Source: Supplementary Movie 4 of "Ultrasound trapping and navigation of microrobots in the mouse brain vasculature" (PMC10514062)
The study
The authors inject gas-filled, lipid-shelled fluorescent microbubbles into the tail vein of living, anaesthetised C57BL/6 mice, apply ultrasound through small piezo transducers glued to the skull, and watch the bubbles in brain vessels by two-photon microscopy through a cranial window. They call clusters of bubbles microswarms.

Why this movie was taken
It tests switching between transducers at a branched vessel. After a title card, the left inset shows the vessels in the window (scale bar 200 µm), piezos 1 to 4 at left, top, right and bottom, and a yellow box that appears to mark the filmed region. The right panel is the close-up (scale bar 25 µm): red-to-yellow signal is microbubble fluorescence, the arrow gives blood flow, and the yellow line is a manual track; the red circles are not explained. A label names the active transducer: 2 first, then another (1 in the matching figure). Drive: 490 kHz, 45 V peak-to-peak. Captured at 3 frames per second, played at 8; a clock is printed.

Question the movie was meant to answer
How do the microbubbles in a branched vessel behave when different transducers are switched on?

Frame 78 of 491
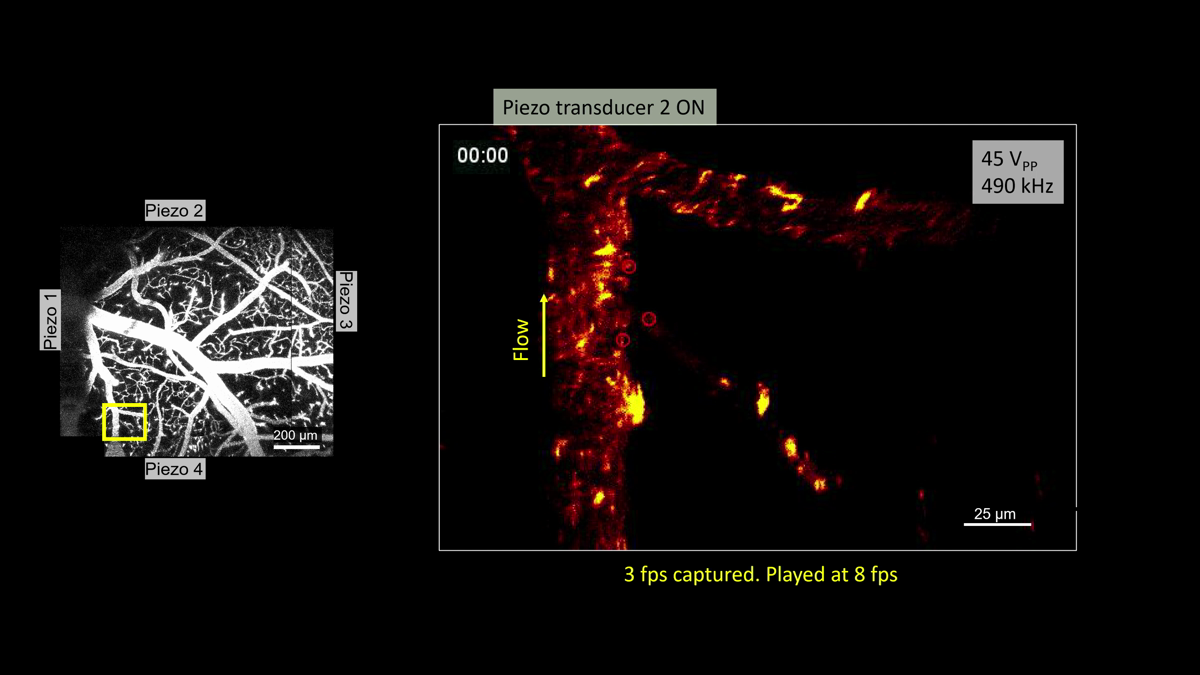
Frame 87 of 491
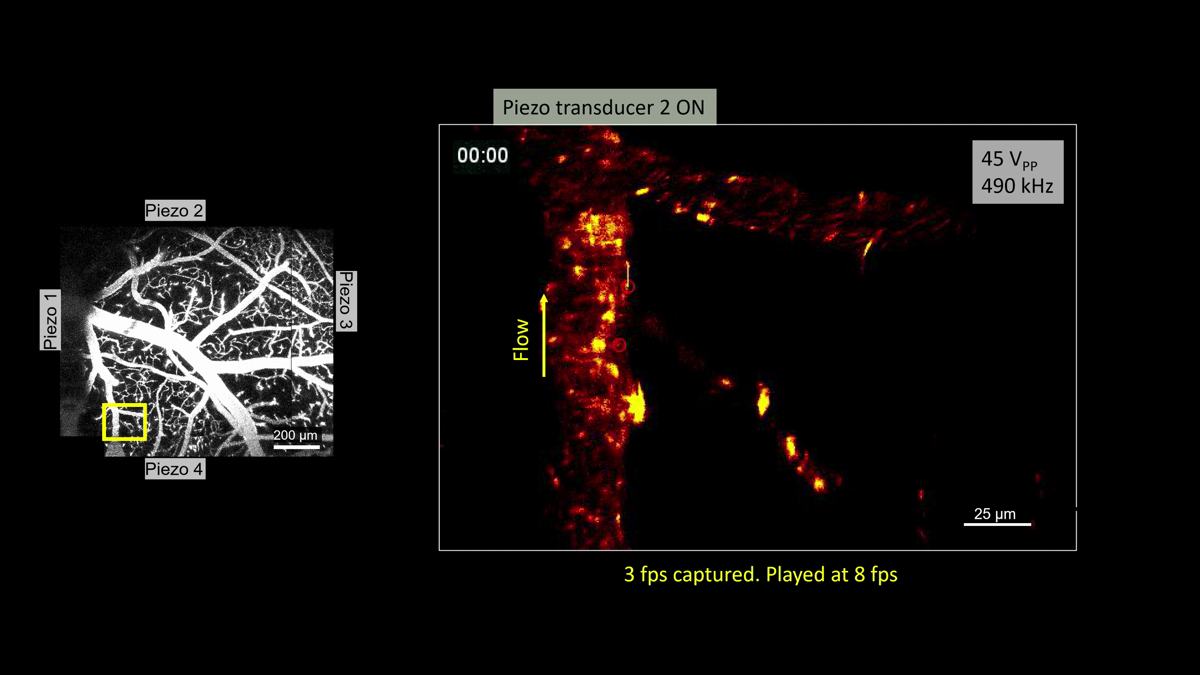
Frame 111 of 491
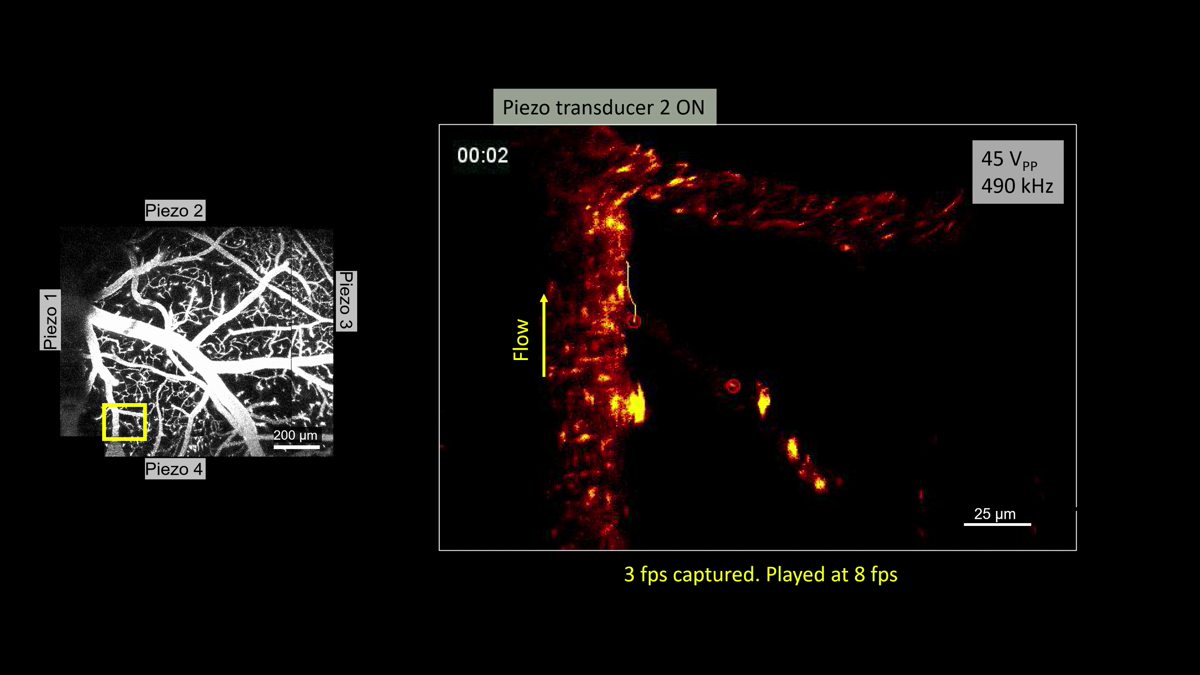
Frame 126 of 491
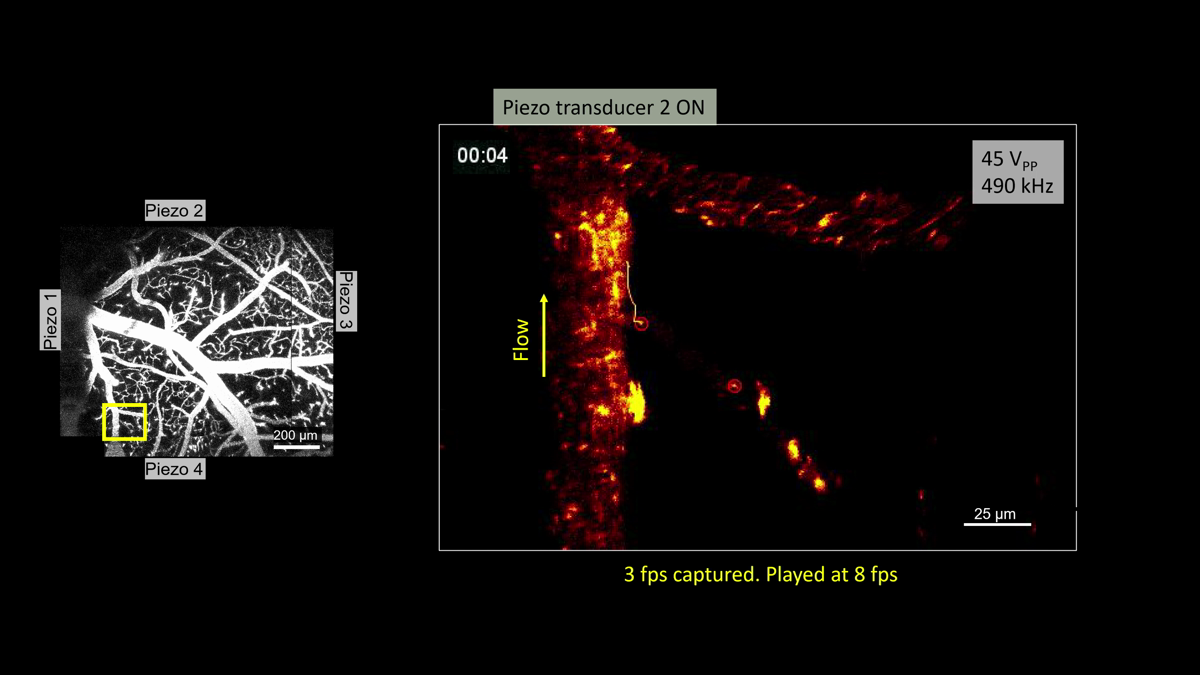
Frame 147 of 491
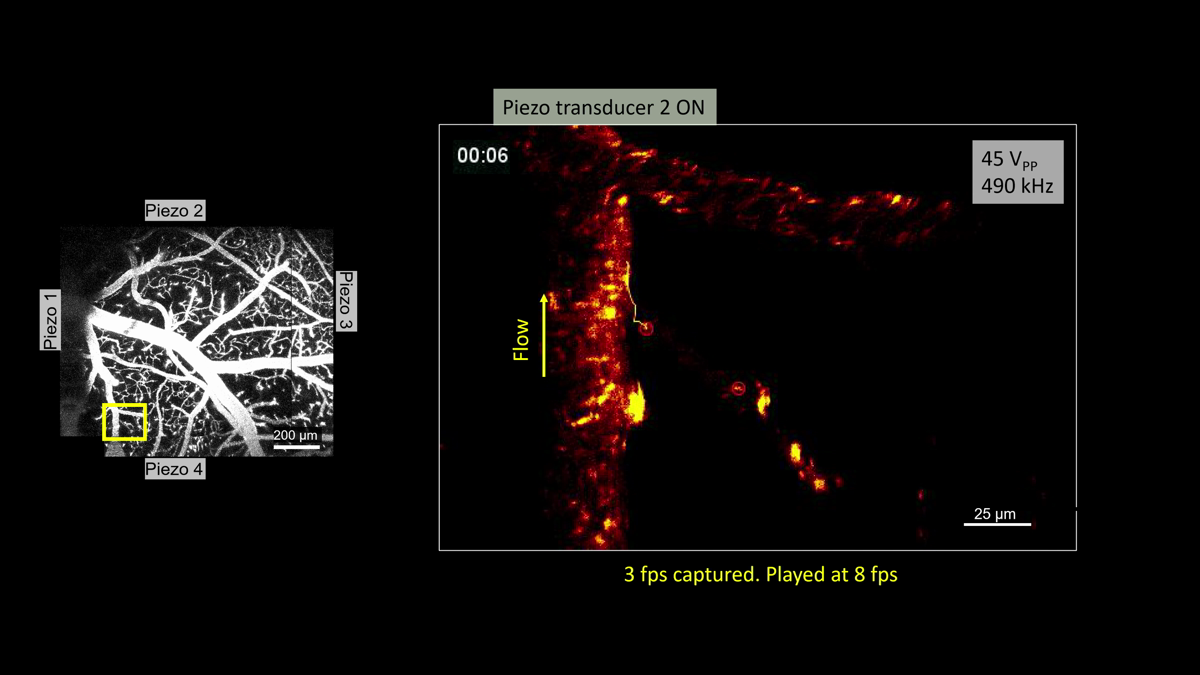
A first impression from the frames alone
All trunk bubbles move opposite to the flow arrow, fastest in mid-lumen. Seen: with transducer 2 labelled on, the whole bubble pattern drifts away from the junction at about 25 µm/s. It moves about 9 µm per capture in mid-lumen and 4–6 µm at the walls. Established: blood drag is weakest near walls, so an acoustic push against ordinary flow should succeed at the wall first. Inference: a mid-lumen maximum looks like moving fluid. Either plasma itself runs opposite to the arrow, or a dense bubble population drags the plasma with it. The second would be ultrasound pumping a vessel segment backward, rather than navigation of a swarm. Only one unlabelled image precedes the transducer label, so this movie cannot separate the two.

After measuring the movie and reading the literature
Vessel contents drift opposite to drawn flow arrow
In a mouse brain vessel said to carry blood upward while ultrasound drives a bubble cluster down against it, the other bubbles in view drift down too, so this stretch of the movie does not show travel against the local stream.

The tests that would settle the cause are missing: no sound-off stretch, no plasma or red-cell channel, and movies 1-3 are too slow to compare (0 of 3 testable). One measurement also weakened the first reading. The mid-lumen excess over the walls held in 94% and 89% of resamples, and a flat profile fits almost as well as a mid-fast one (0.158 against 0.162).

What is seen is direction. The trunk is drawn with blood flowing up, and a bubble cluster is said to be driven down against it. In frames 78-197 the rest of the trunk pattern also moves down in 33 of 40 successive captures, while mismatched images give 53 of 110; injected shifts were recovered in 5 of 5 cases. Bubbles can be followed by eye. The shift is about 3-4 µm per capture at the walls and up to 8.7 µm in the middle in frames 78-111. After frame 197 no direction can be measured (9 of 14, then 46 of 84), so the stated end at 239 is too late.

The cluster does not stand out from its neighbours. Its head descends at about 9, 7 and 5 px per capture, and the wall strip beside it at about 6 px the same way, though drawn marks may contribute. In this one trunk, in this one movie, the recording does not demonstrate travel against local fluid. The later stretch in the small branch was not tested.

The inferred explanation is that the fluid itself was creeping down. Bubbles pushed separately against an upward stream should win first at the walls, and that wall-fast pattern fits worst (0.142), but separate pushing is not excluded. At about 26 µm/s the trunk was far slower than the several mm/s the authors plot for such widths, so a nearly stalled linking segment, or an arrow not valid for this recording, is the ordinary cause. Reversal in linking brain vessels when pressures change is known. The source reports slowed flow with clogging and transducer-dependent swarm speeds, but not reversal. Sound pumping the plasma is possible, with no direct support: the single pair spanning the label already leans down and the branch is unchanged.

Later trunk spots lengthen (2.34 to 3.41 px). That suggests faster downward flow only if the scan ran top to bottom, which is inferred from slant in the other movies, not stated. The earliest bin (2.71) breaks the trend.

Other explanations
1. Sound pumps the plasma backward through dense bubbles or streaming: about 13% (counted inside the 65%). For: label on, dense bubbles; Fig. 4d shows vessel speed changing greatly with the transducer. Against: lean already present in the one pair spanning label onset; branch unchanged; stretch keeps growing under one label. No on/off cycle, so not excluded.

2. Each bubble pushed separately while plasma goes up: about 23%, raised because a flat profile fits nearly as well (0.158 against 0.162). For: transducer 2 is drawn at the top. Against: wall-fast fits worst; swarm and neighbours move alike.

3. Tracking error or aliasing: about 4% for frames 78-197 (33 of 40 against 53 of 110 mismatched; 5 of 5 injected shifts recovered). It cannot be ruled out after 197, where no direction was found.

4. Reversed frame order or flipped display: about 7%; pixels alone do not exclude it.

5. Tissue drift: below 1%; wall body and branch edges stay put.

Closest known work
Nearest opened: PMC10514062 (source). Same recording; reports slowed flow with clogging and transducer-dependent swarm speed, and calls the swarm's path upstream. Left as new: other trunk bubbles move the same way as the swarm, in 33 of 40 pairs.
PMC10621965 (opened, passages): blocking an artery reverses flow in linking cortical vessels in simulation, and it cites in vivo reversals. Same kind; differs in arteries, stroke, no bubbles or sound.
PMC6610068 (opened, passages): objects moving with the scan look longer. Method only.
PMC9800738, PMC10945333 (openings only): ultrasound with microbubbles can shut down perfusion; no reversal in the text seen.
PMC13264341 (opening only): bubbles frozen in a flowing channel.
Eight searches showed no backward pumping of blood by bubbles; coverage is limited.

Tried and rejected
Single-pair peak shifts were too noisy; pooled with mismatched controls instead. Colour detection of the track head failed; switch-on times worked in the trunk stretch, noisy later. Zero-shift peaks in the late upper trunk are a stationary feature, not stopped flow. The first version's claim of a clear tube-flow profile was weakened after resampling and model comparison. Weak +110 to +128 px matches in 197-269 are below the null level and dropped as evidence. A check was a failed script.

